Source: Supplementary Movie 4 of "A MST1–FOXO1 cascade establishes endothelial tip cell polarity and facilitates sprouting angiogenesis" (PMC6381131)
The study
The authors ask how endothelial cells at the front of growing vessels are directed, and test the roles of the kinase MST1 and the transcription factor FOXO1 in mice and in cultured human umbilical vein endothelial cells (HUVECs).

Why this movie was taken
It is the control for single-cell tracking in a wound scratch assay; companion movies show cells with MST1 or FOXO1 knocked down. Confluent HUVECs transfected with control siRNA (label: siCont) were scratched with a pipet tip and filmed by phase contrast, with no fluorescent marker. One panel: the cell layer is on the left and the cell-free gap on the right in the first frame. Coloured squares and dotted lines are presumably the CellTracker overlay (tracked cells and their paths); some dots are already drawn in the first frame. The methods give one image every 10 min for 15 h, but the file has 74 frames, so its exact span is unsure. No clock or scale bar is visible.

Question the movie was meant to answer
How do individual control cells move after the scratch, in speed, direction and persistence, and what shape do they have?

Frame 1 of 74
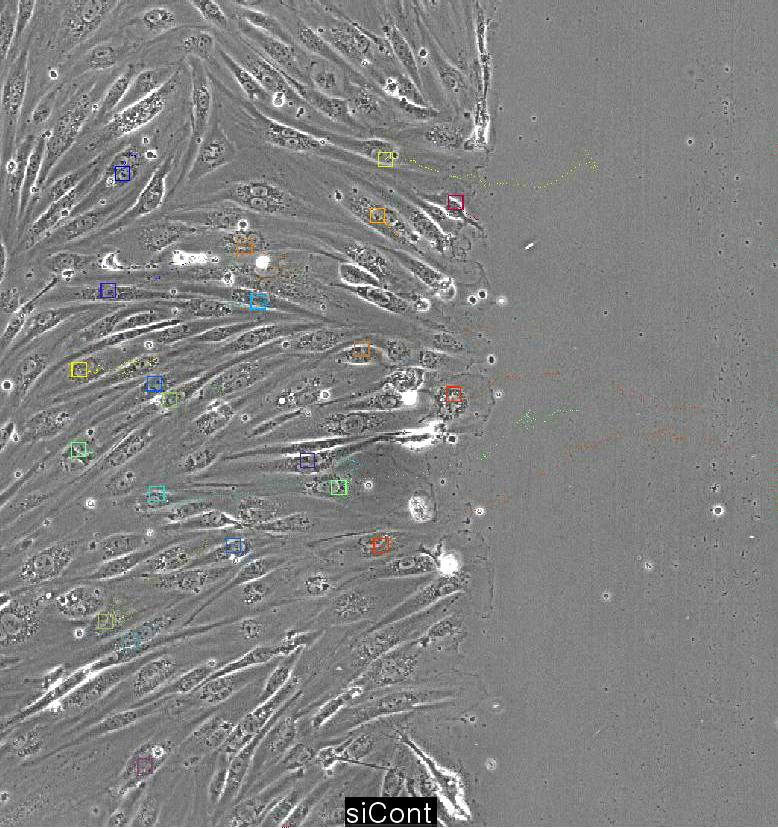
This is a sheet of human umbilical vein endothelial cells whose wounded edge now faces open substrate. In endothelium generally, VE-cadherin junctions couple neighbours and crowding restrains them. A free edge releases that restraint: Rac- and Cdc42-driven actin assembly pushes out a lamellipodium, new integrin adhesions grip the matrix, myosin pulls up the rear, and the nucleus–Golgi axis turns toward the gap. Followers take direction from cells ahead through their junctions. Here control siRNA should leave MST1 and FOXO1 intact, so the tracked cells set the baseline for speed, direction and persistence, both at the front and deeper in the sheet.

The sheet is still confluent and the gap holds only scattered debris. Spindle-shaped cells pack into locally aligned swirls, and many in the middle already point toward the wound, though one frame cannot say whether the scratch caused this. Some front cells have already spread thin, faintly outlined lamellae onto the bare surface, so protrusion has probably begun while cell bodies remain in the sheet. Other edge cells are phase-bright and rounded or contracted, probably injured or retracted by the tip; one near the top lies along the edge. The dots already in the gap are probably overlay left from later paths, not evidence of movement so far.

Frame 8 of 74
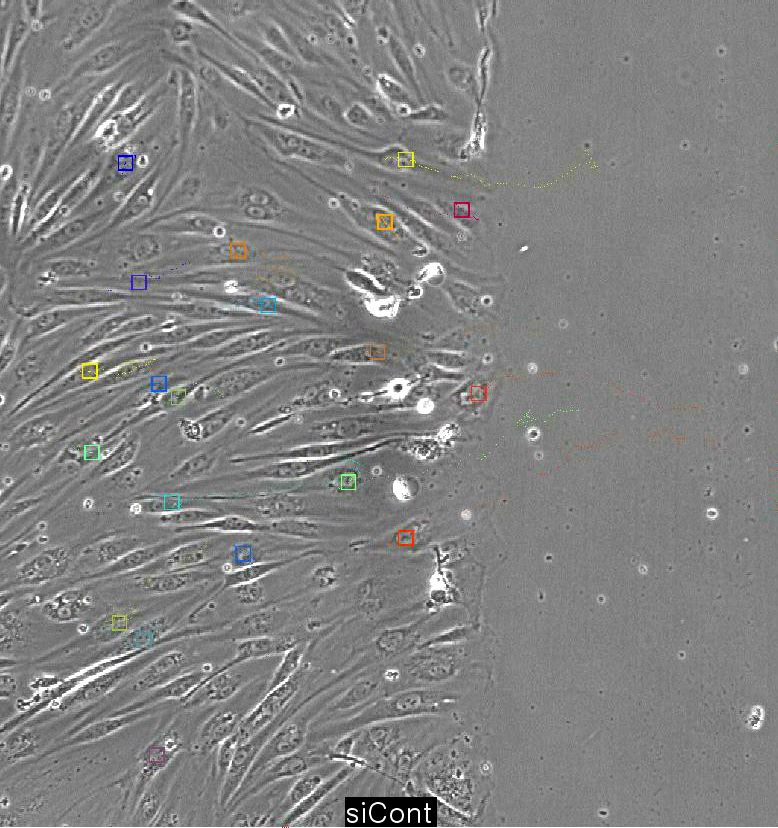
The control sheet is starting to migrate: cell bodies are now following the early protrusions, as expected if Rac-driven spreading and new adhesions at the front are being converted into traction. Most tracked cells shift toward the gap, by less than half a cell length. Two near the front move farther than most, but so does one deep spindle cell, gliding along the aligned cells around it. Others barely advance, one slips slightly backward, one deep cell toward the upper flank moves along the wound, and one near the lower flank moves obliquely. Direction is therefore shared but uneven, perhaps because junctions and existing alignment still constrain many cells. No tracked cell has yet crossed into open substrate.

The edge is also sorting itself out. A phase-bright cell at its lower end first contracts further, drawing onto a thin process, and then abruptly flattens into a broad, granular shape, so it was contracted rather than dead. Two cells just behind the front round up or shrink onto thin processes, probably from injury or lost adhesion. The uppermost front cell is advancing along its pre-drawn dots, supporting their reading as later paths.

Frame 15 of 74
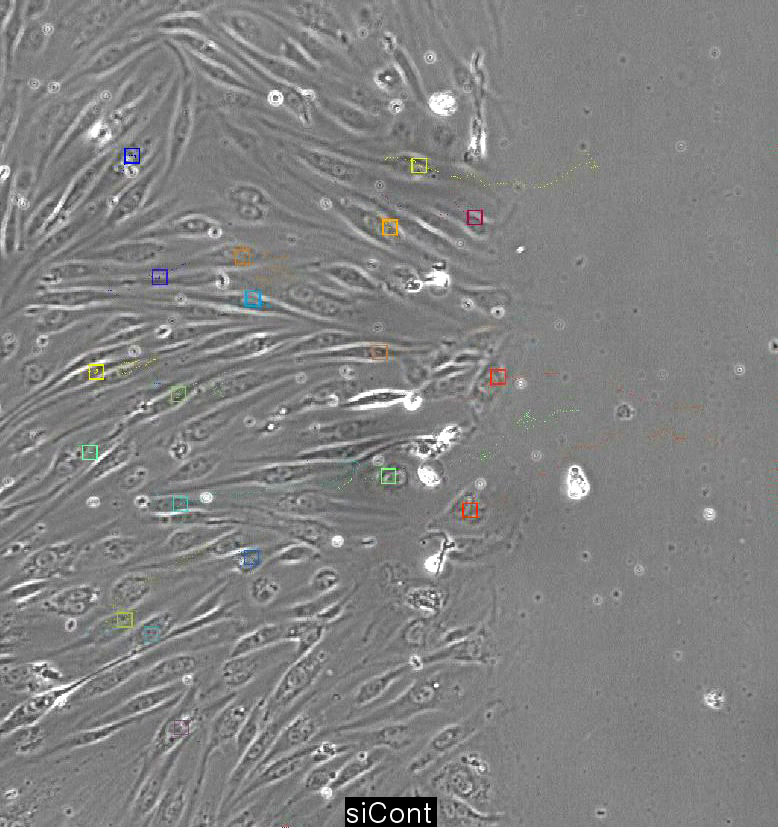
The control sheet is now speeding up near its lower middle, behind the edge as well as at it. The tracked lower leader moves steadily toward the gap by roughly a cell length and changes from narrow to broad, with a thin lamella fanning ahead. This fits sustained Rac-driven protrusion coupled to myosin-driven pulling of the cell body. The tracked cell directly behind it covers the next greatest distance, about half as far, and outpaces the tracked front cell above the leader, so a place at the edge does not by itself set speed. The margin gains little ground elsewhere, so cell bodies are mostly catching up with lamellae already laid down. Deeper cells mostly creep forward; one spindle cell slides backward along its neighbours, while another near the lower flank moves obliquely and keeps pace with the follower, so direction remains looser behind the front.

Just behind the edge, one rounded cell re-extends into a phase-bright spindle, so my earlier suggestion of injury or lost adhesion was too strong for it; its contraction was at least partly reversible. Another bright, rounded cell shrinks and then disappears, probably by detaching, and thinly spread neighbours occupy its place.

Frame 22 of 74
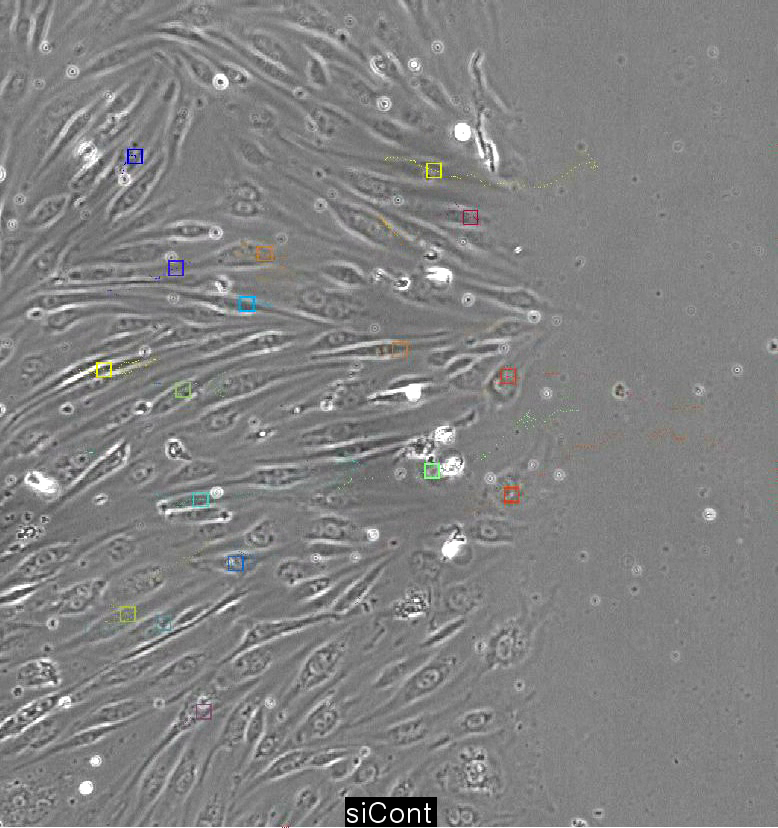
The control sheet keeps advancing, but each cell sets its own pace. The lower lead cell surges, almost stalls, then resumes obliquely, ending about half a cell length farther into the gap. This start-stop motion suggests that traction and rear release alternate beneath a broad lamella. The tracked follower behind it covers a similar distance more evenly. It may be moving into space the leader vacated or be guided through junctions; phase contrast cannot separate these.

The margin becomes uneven as elongated cells converge on a pointed projection in the upper middle, while an edge cell farther down broadens and spreads forward. Position alone does not ensure progress: one upper front cell slips slightly back, and two deeper cells also move backward. Other deep cells mostly creep forward. Two track markers vanish, which alone does not indicate cell loss.

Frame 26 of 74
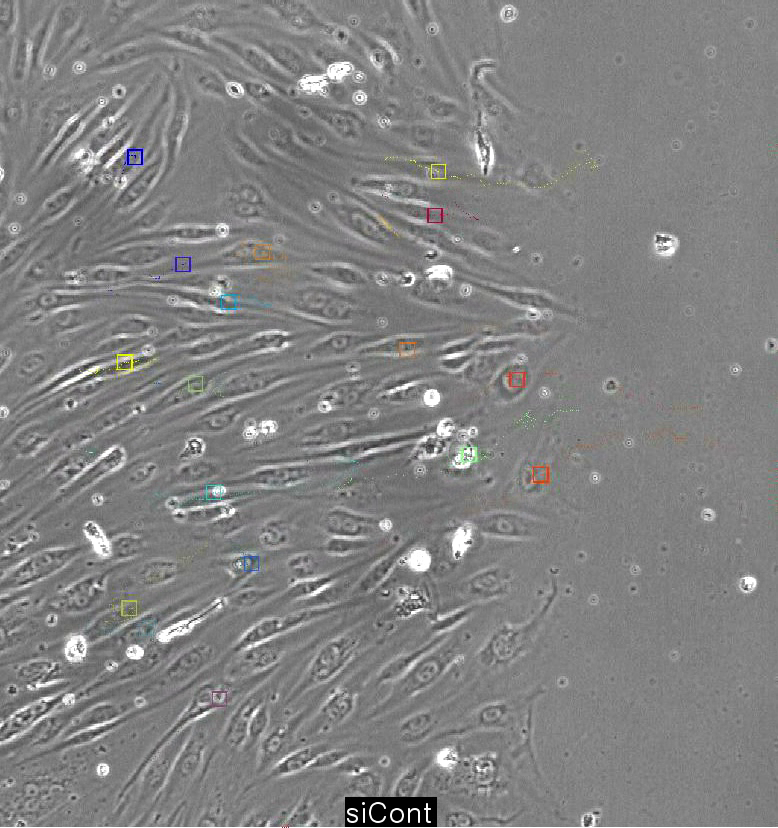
The control sheet is extending its margin without a matching advance of every cell body behind it. The lower leader moves steadily into the gap, still obliquely, while the follower behind it advances at least as far. This keeps the pair together, compatible with junctional guidance or space opening ahead. At the upper-middle point, the front cells push a fine process farther out, and a broad cell below grows a long, curved protrusion. Actin-driven extension is probably outrunning body translocation here.

The upper front cell keeps moving backward by about as much as the leader advances, withdrawing its leading tip as its body slides, so my "slightly back" now understates a persistent retreat. Neighbour tension or lost forward anchorage could cause this. Deeper spindles glide both forward and backward along their alignment, so shape sets an axis but not a direction.

Near the lower flank, a deep, very thin spindle draws in both ends, then within one step turns intensely phase-bright and shorter along the same line, with round bright bodies beside it. It is probably losing adhesion and contracting, perhaps as it dies, though some of the bright bodies may be floating.

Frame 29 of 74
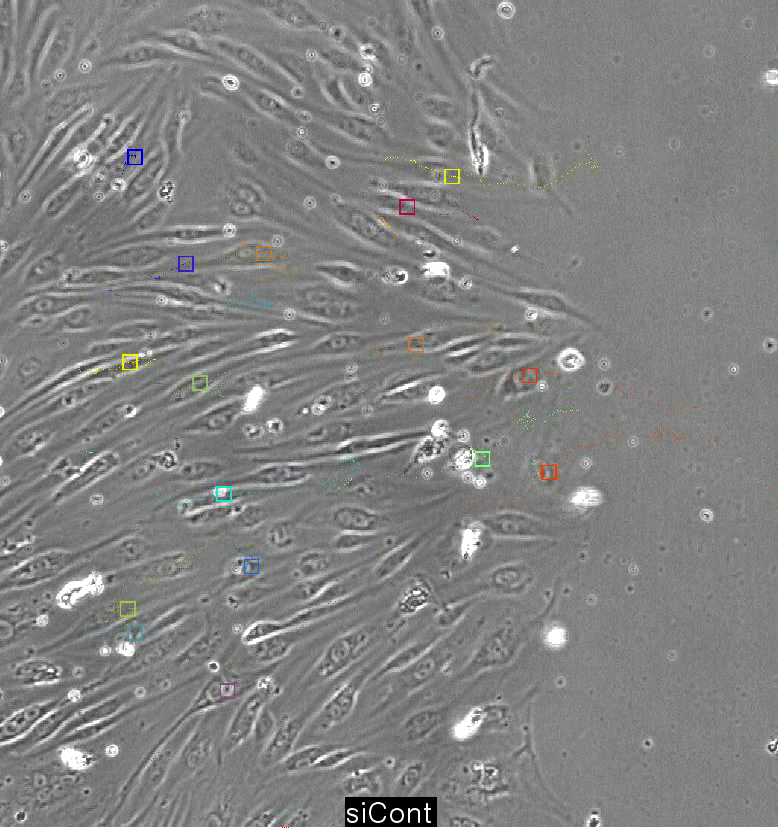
The control sheet is still advancing cell by cell, and cell bodies are now catching up with earlier protrusions. At the upper-middle point, the front cell's body slides forward while its pointed process reaches farther into the gap, so adhesions there are probably firm enough to transmit myosin-driven pull. An edge cell above it also extends a thin process. The lower leader gains only a little, and its follower slightly more, so the pair still moves together.

The retreating upper front cell keeps an undiminished pace, moving back about three times as far as the leader advances, while the tracked cell just above it goes forward. Its marker sits near its withdrawing forward end rather than clearly on the nucleus, but the spindle around it shifts too. This is individual sliding rather than local recoil of the sheet, probably with junctions remodelling between neighbours. Several deep cells barely move.

Near the lower flank, the collapsing bright spindle is gone: in the next frame only rounded bright bodies remain along its line, and these drift off, leaving the neighbouring spindles in place. It has most likely detached and died. No attached daughter cells appear, so division is unlikely.

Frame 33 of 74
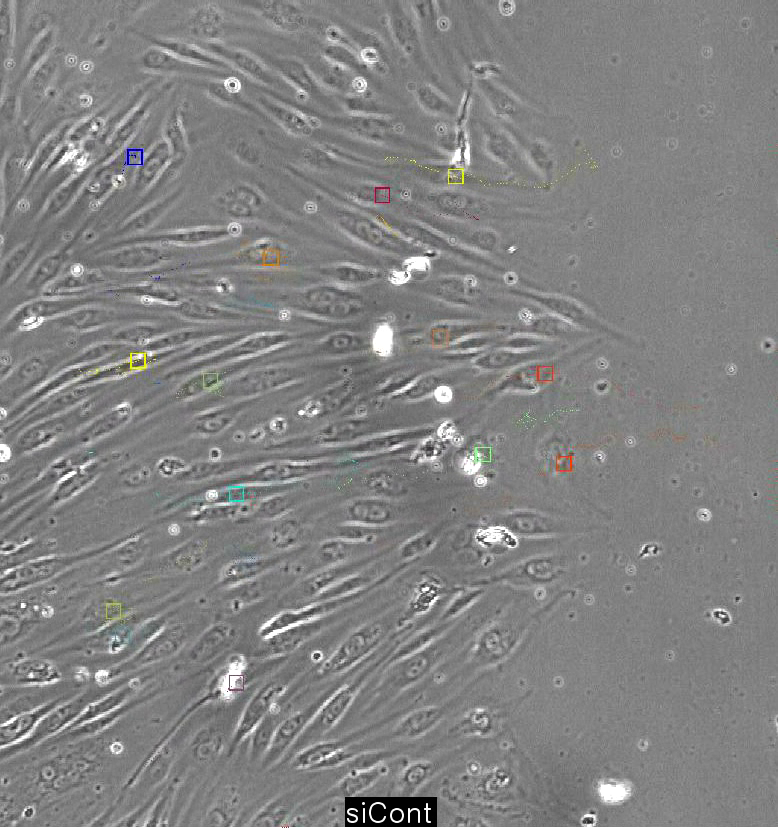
The control sheet is still moving unevenly, with the central front gaining most. The lower leader and the tracked front cell above it advance at similar, fairly steady rates, while a spindle behind the upper-middle point glides forward farther than either, so speed is not set by edge position alone. The point's fine process lengthens and its cell body follows, consistent with repeated actin-driven extension, adhesion and myosin-driven pulling.

The tracked cell directly behind the lower leader almost stalls, so the two separate. This weakens my idea of a guided pair: space opening ahead is not enough to draw it forward, and loosely attached neighbours might be hindering it. The retreating upper front cell keeps its backward course at first as nearby cells hold or advance, then nearly stops, so its movement is persistent for hours without being wound-directed, but not indefinitely.

Along the lower edge, a broad cell's thin process swings outward, probably exploring the free substrate. A phase-bright cell just behind the front abruptly pivots but stays in place, suggesting weak, localised attachment.

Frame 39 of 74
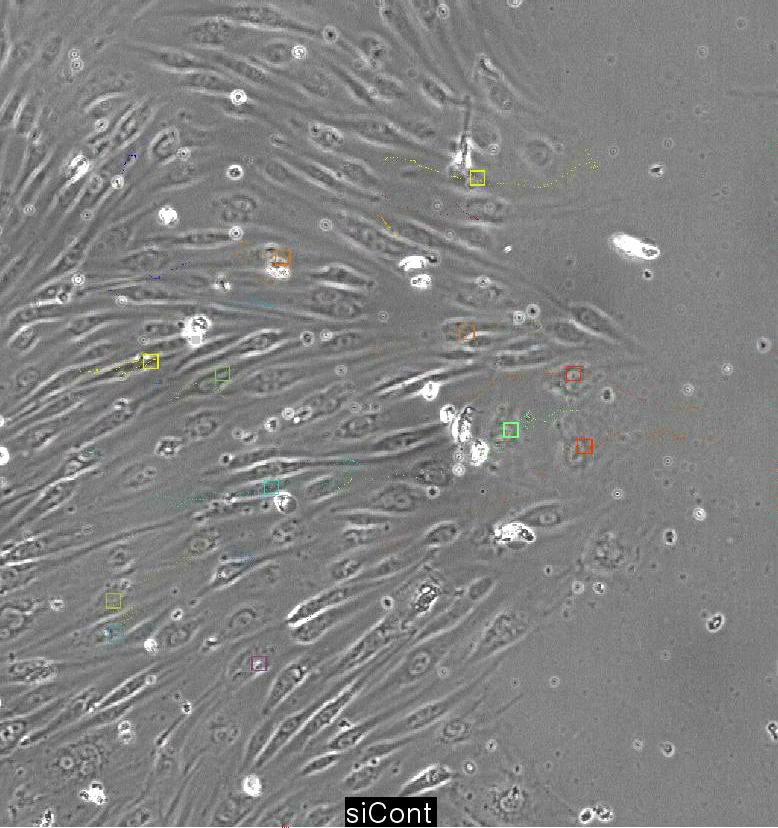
The control front is opening out as cells that reach free substrate trade the packed spindle shape for a broad, thin one. The tracked cell just above the lower leader spreads as it advances. An untracked spindle farther down the margin apparently surges into the gap, more than twice as far as the tracked leaders, and becomes broad and granular. Losing neighbours on its flanks probably lets Rac-driven lamellae widen.

The stalled follower barely moves at first, then accelerates obliquely, almost parallel to the lower leader's path, and outruns it. My last note made too much of a temporary stall: guidance remains possible, perhaps after release from the bright cells clustered beside it. At the upper-middle point the process tip now holds while the cell body slides up behind it, consistent with myosin-driven retraction toward an anchored front.

Deeper, one spindle matches the leaders' pace while others creep or move along the wound. The backward-moving cell loses its marker, so its fate is unknown.

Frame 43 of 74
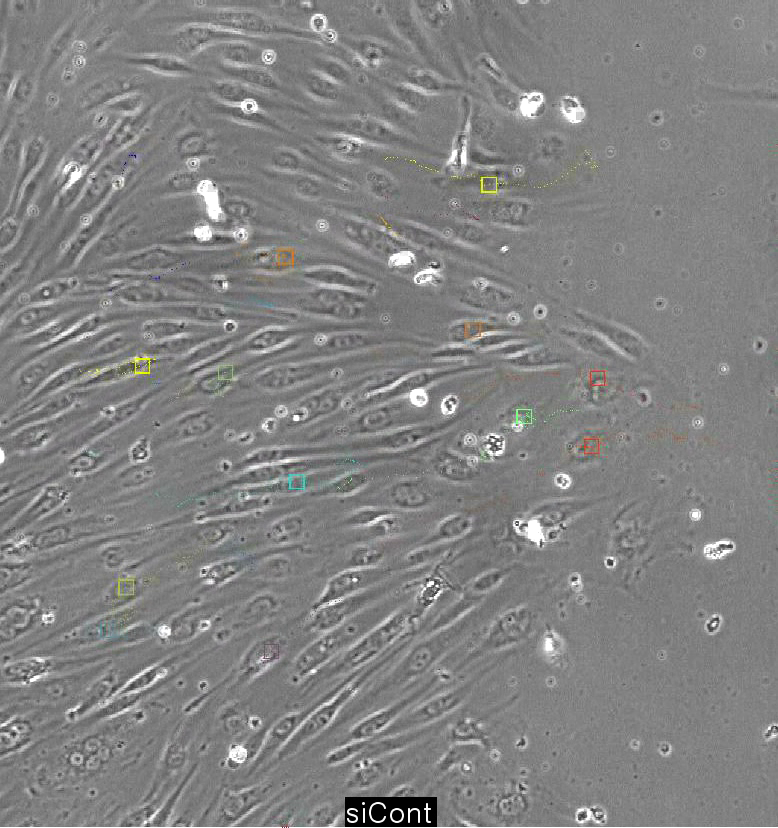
The control front is passing the lead between cells. The tracked cell above the lower leader now moves farthest of the tracked front cells, about three times as far as that leader, which nearly stalls; each probably alternates between firm anchorage and rear release. The untracked broad cell farther down keeps gaining ground and flattens into a thin, faint sheet, consistent with sustained lamellipodial spreading. At the upper-middle point, the front cell's body again slides into its process while the tip gains little, leaving a fuller spindle at the margin.

The follower advances mostly at the start, pauses, then moves slightly as the bright cluster beside it breaks up. Its renewed migration preceded that breakup, weakening my idea that release from those cells freed it.

Deeper, one spindle steadily matches the fastest tracked front cell, another slides backward, and two near the lower flank advance obliquely along their neighbours' axis. Alignment probably channels movement there, while its sign varies between cells.

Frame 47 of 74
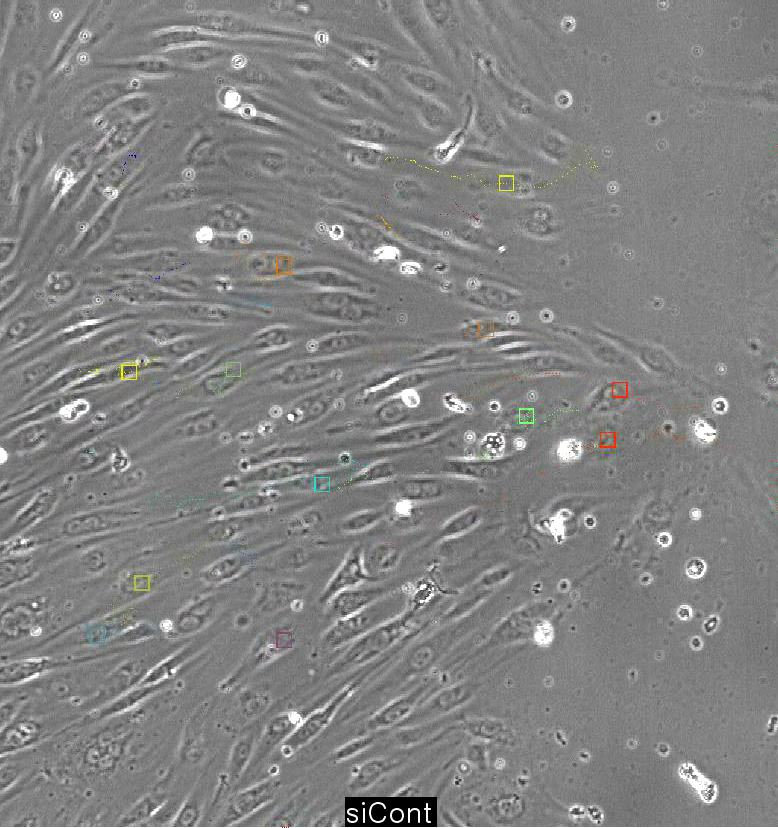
The control front is moving forward again along most of its width, and it is no longer alone in the gap. A long, thin process and the body behind it enter from the far side near the top, with fainter cell outlines lower down, probably the leading cells of the opposite wound edge. On the near side the lower leader restarts with a modest, fairly even gain, while the tracked cell above it still outpaces it and angles slightly toward it. At the upper-middle point, the front cell's body slides well into the gap and separates from the one behind, and an untracked edge cell higher up advances similarly. Renewed rear release and myosin-driven pulling probably drive these gains.

Shape looks tied to the migration cycle. The upper leader narrows from broad to obliquely elongated as it advances, and the broad cell farther down carries its nucleus forward ahead of a thinning, granular rear. My frame 39 note made spreading sound like a one-way change on free substrate; here it is partly reversible.

The follower shifts forward then back, ending where it began. Deeper, one spindle keeps pace with the leaders, while another continues backward, so direction persists individually without always being wound-directed.

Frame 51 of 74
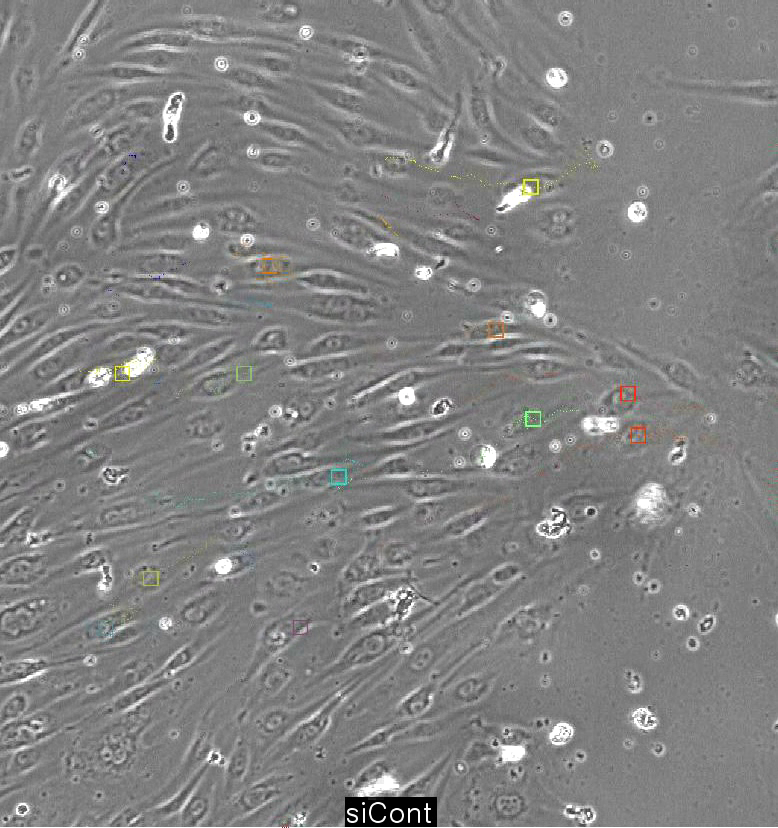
The control front hands the lead back to the lower leader, which creeps and then lunges, gaining most of its distance in the last step and about three times the upper leader's total. That step probably spans two recording intervals, because the file skips about every fifth image; even so its rate roughly doubles. Faster rear release, stronger traction or both could do this. The tracked uppermost front cell instead glides steadily almost as far, so persistent and start-stop migration coexist along one margin. At the upper-middle point, the front cell's body and process both advance at a steady pace, probably because protrusion and myosin-driven pulling are well matched.

Deeper, one spindle near the lower flank advances obliquely and another steadily forward, while one higher up slides backward along its axis. A phase-bright body covers another backward-moving cell, making its track less secure.

The cells on the far side of the gap become clearer, and the uppermost of them slides its nucleus inward along its thin process. The opposite edge is therefore migrating too, but no contact is visible.

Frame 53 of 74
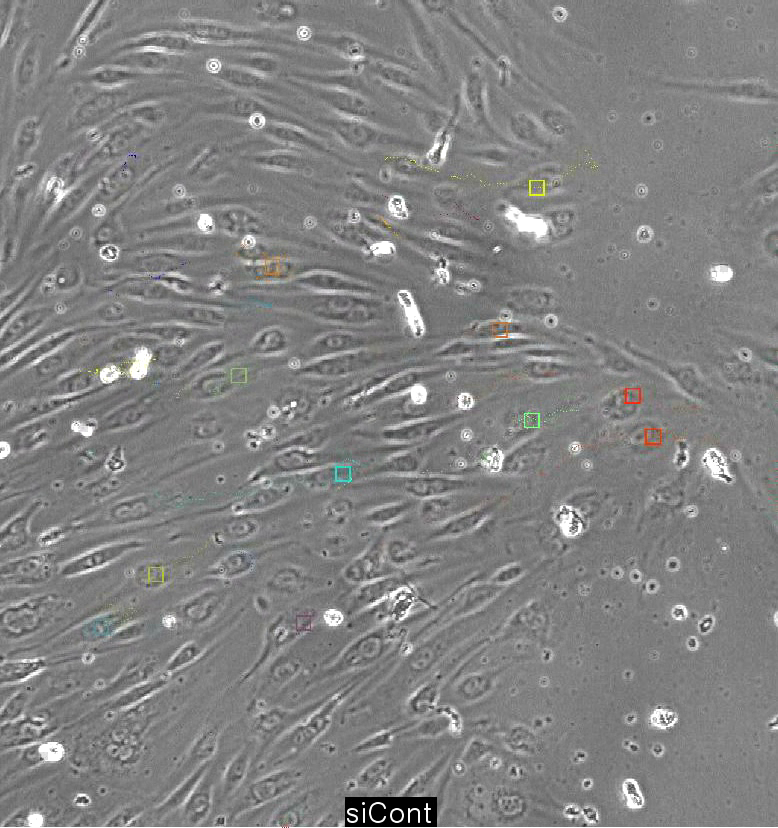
The lower leader is still in its migratory burst, making most of its gain in the first step and slowing in the second, for about three times the upper leader's small advance. The burst now spans several recording intervals, so several rounds of protrusion, anchorage and contraction fit better than one snap of rear release. The uppermost front cell keeps gliding forward at a steady rate, while the follower hardly moves, so the leader is separating from it without pulling it along.

At the upper-middle point, the front cell's body continues into its process and the tip gains little, again fitting traction against an anchored front. Below the leaders, the untracked broad, thin, granular cell comes back into view once a floating body drifts off it; it lies at least as far into the gap as they do.

Deeper spindles mostly creep forward, but one slides backward, mainly in the second step. The backward-moving cell under the bright bodies loses its marker, so its fate is unknown. Cells of the opposite edge are also edging inward, but neither wound edge has visibly made contact with the other.

